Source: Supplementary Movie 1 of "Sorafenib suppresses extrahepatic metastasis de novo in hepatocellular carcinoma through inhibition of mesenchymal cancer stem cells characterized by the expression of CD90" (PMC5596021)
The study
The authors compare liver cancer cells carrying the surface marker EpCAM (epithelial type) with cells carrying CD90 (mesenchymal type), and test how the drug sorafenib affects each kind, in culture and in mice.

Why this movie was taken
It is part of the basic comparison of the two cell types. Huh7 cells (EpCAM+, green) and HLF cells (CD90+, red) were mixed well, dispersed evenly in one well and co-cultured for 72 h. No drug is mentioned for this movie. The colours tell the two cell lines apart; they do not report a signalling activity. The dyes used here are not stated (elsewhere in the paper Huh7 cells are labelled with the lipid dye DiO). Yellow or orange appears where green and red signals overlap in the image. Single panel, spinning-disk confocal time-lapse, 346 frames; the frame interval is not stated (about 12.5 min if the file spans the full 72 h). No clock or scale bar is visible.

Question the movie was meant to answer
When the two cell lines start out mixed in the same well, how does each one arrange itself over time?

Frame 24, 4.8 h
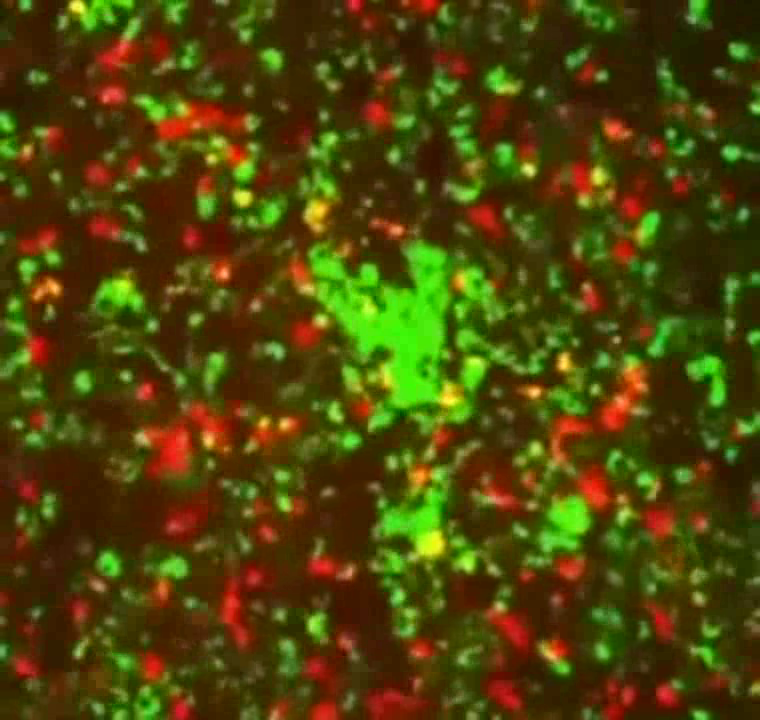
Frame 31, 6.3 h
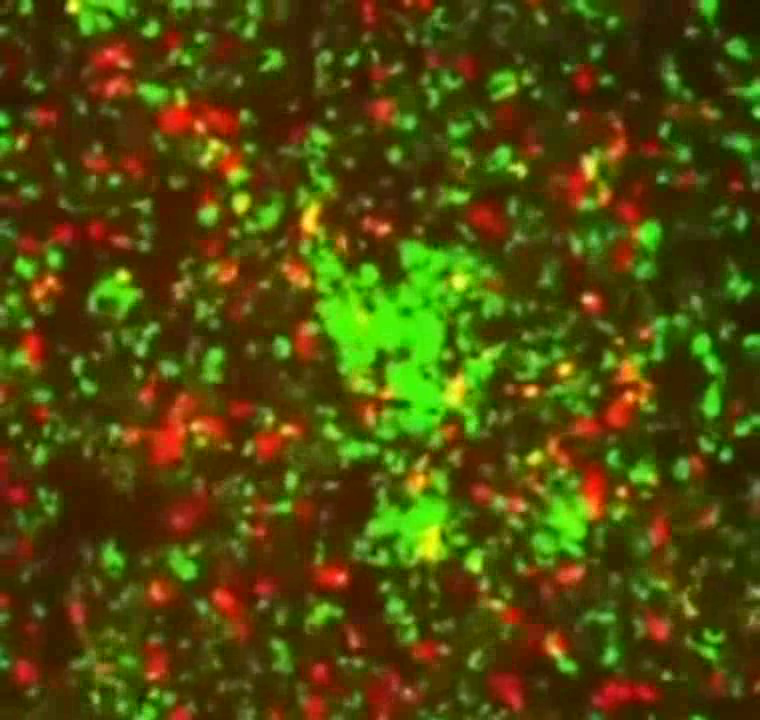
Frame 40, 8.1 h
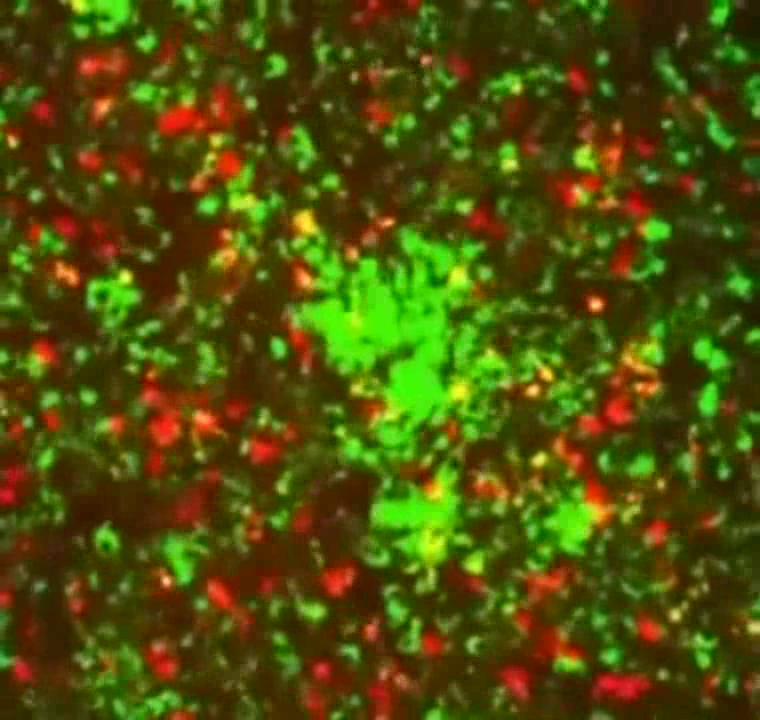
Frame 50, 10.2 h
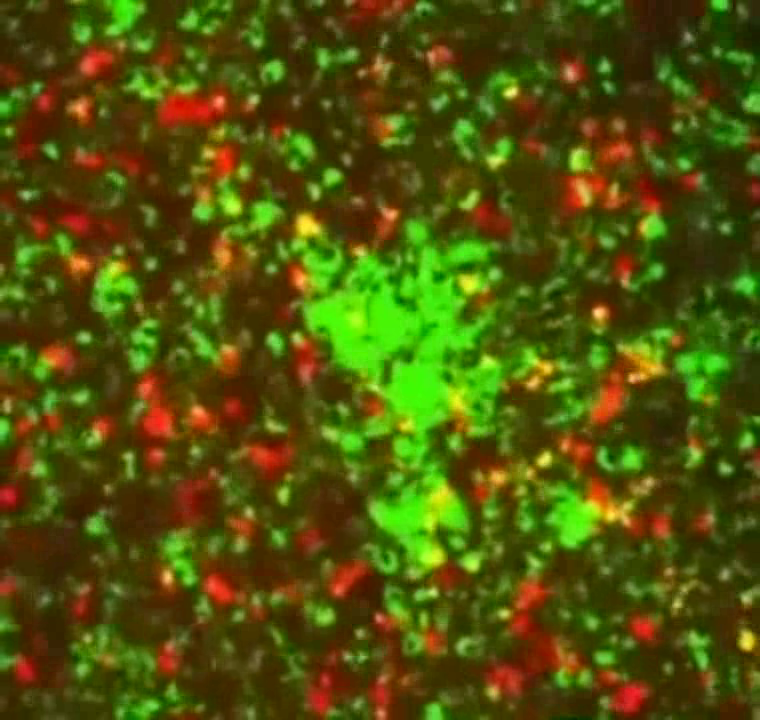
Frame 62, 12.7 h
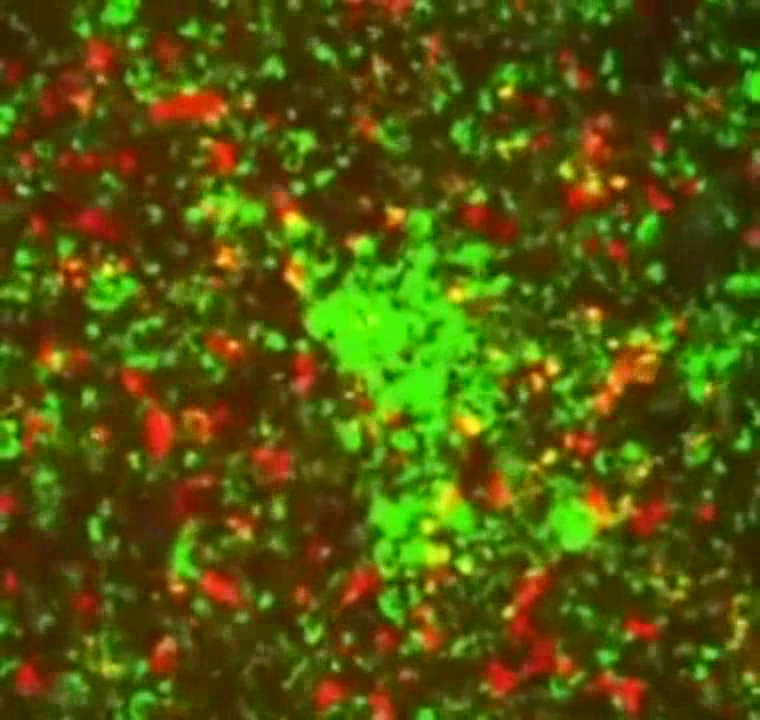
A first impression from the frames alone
Mixed HLF-Huh7 bodies become embedded in the Huh7 island, round up and stay there for tens of hours. Seen: a mixed body at the lower right of the island recurs at nearly the same place from about 4.8 h to 72 h. It starts irregular and partly HLF-dominated at the edge. Huh7 signal then surrounds it, and from about 47 h it is smooth and rounded. A second rounded mixed body becomes distinct near 41-45 h and also stays. Known: epithelial cancer cells can internalise neighbours (entosis), and cells can also stack, fuse or exchange dye. Inference: at least one HLF cell may be enclosed by or internalised into the Huh7 sheet rather than sorted out. An HLF cell trapped above or below the sheet, or a fused cell, remains possible. Continuous identity between contact-sheet frames is likely but not proven.

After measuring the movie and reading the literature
Two double-coloured bodies held by a liver-cell island
In one mixed culture of two liver cancer cell lines, two small bodies showing both colours stayed with a green cell island, one in a notch at its edge that never fully closed and one inside it from about 30 h, but the movie cannot show whether they are swallowed cells, cells lying above or below the sheet, or cells that picked up both dyes.

The test this claim needs, a z-section with membrane or nuclear labels, cannot be run on this movie, and the island's green is clipped. So whether HLF cells are internalised cannot be told. What can be checked is two bodies in one island.

Mixed Huh7 (green) and HLF (red) cells are said in the paper to sort into a Huh7 nodule with HLF around it. The first reader saw double-coloured bodies that seemed to become embedded, round up and stay. They exist, but much of that story fails. The right-hand body is never surrounded in the image plane: 0 of 275 measured frames reach nine-tenths of directions green, and about 0.71 is typical at the end. It sits in an edge notch. It was round at 21-31 h, elongated to about 52 h, then compact again, so there was no single rounding. Staying for tens of hours is not peculiar to the island: of 18 bodies followed from frame 61 to 346, 17 end outside it.

Its colour history is the more informative part. The site begins as an orange-red body touching the young island; green rises from 92 to 234 between frames 12 and 24 while red stays high, well before Huh7 cells lie around it. Two weak links remain: it meets another red body at frames 50-55 and a swap is possible, and it fails my strictest tracking test for frames 1-31.

The left body is different: green on every side in all frames measured after frame 200, it appears at about 29-30 h and brightens where it stands. Its origin is unknown. That suits material coming into focus, or local gain of red label. Both bodies move partly with the sheet (p=0.006 and 0.0005), though not by the same net distance.

Among 22 tracked red bodies, 5 had yellowed by 6 h. Yellowing correlates with surrounding green (r=0.63, p=0.001), less than I first measured, and 2 of the 5 had almost no green around them. Overlap in depth is my preferred reading, with dye or vesicle exchange next. The paper itself scores yellow cells as Huh7 holding HLF vesicles, and DiO is known to pass between cells without much fusion. Huh7 entosis and mesenchymal cell hybrids are also known, so even a true internalisation would be a new pair for a known process.

The other two movies keep the lines apart. Verdict: two double-coloured bodies confirmed, embedding for one in the plane, mechanism untested, low interest.

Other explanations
1) Dye or membrane transfer, vesicle uptake (either way), about 22%. FOR: the paper counts 49.2% of labelled cells in control as HuH7 carrying HLF label (Fig 4C/D); DiO transfer without much fusion is documented (PMC4175751); spot 2 is a green place gaining red. AGAINST: spot 1 is red gaining green in about 2.5-5 h, the reverse of the paper's case; dyes in movie 1 not stated.
2) Huh7 internalises an HLF cell or corpse (entosis, non-professional phagocytosis), about 9%. FOR: spot 2 surrounded in every frame after f200; Huh7 can form entotic figures (PMC10787830). AGAINST: spot 1 never surrounded in the plane (0 of 275 frames) and yellow beforehand; no vacuole, nucleus or degradation visible; no single rounding.
3) HLF takes up Huh7 material, or fusion, about 8%. FOR: spot 1 gains green while keeping red. AGAINST: no nuclei or membranes seen; the f50-55 meeting is followed by a red body beside it again.
4) Unrelated cells following each other at the site, about 6%. FOR: f50-55 gap, failed strict test f1-31. AGAINST: f61-346 passes forward-backward tracking for spot 1.

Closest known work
NEAREST, opened: PMC5596021 (source): same two cell lines, yellow cells scored in fixed images as vesicle capture. LEFT AS NEW: only that 2 such bodies in one island are followed in time. PMC10787830 (passages opened): entosis in Huh7 and Hep3B under starvation, detachment or RND3 loss; same host line, but tumour cells of the same type, with nuclei and actin resolved; no HLF in the passages read. PMC5101832 (opened): mesenchymal and embryonic stem cells give double-coloured hybrids by fusion or entosis; same colour ambiguity, solved with nuclear reporters; different cells, mesenchymal cell is the host. PMC4175751 (opened): DiO moves to 92% of co-cultured stem cells with about 9% cytoplasmic transfer; different cells. Search abstracts only, not opened: PMC10353338, PMC6695441, PMC12009367, PMC10530979.

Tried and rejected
My first correlation of yellowing with neighbouring green (r=0.85) counted the body's own green; with an annulus that leaves the body out it falls to 0.63 and the first value is withdrawn. 'Spot 1 embedded': rejected in the image plane, 0 of 275 frames. 'Persistence shows trapping': rejected, 17 of 18 persistent bodies are outside the island. Single late rounding: rejected. Red bleed-through: rejected. Repeated frames: none. Flat sheet cover alone for spot 1: weakened. Green dip as a test: unusable, clipped. Tracing spot 2 to a migrating HLF cell: failed at f134. Other movies: not usable.

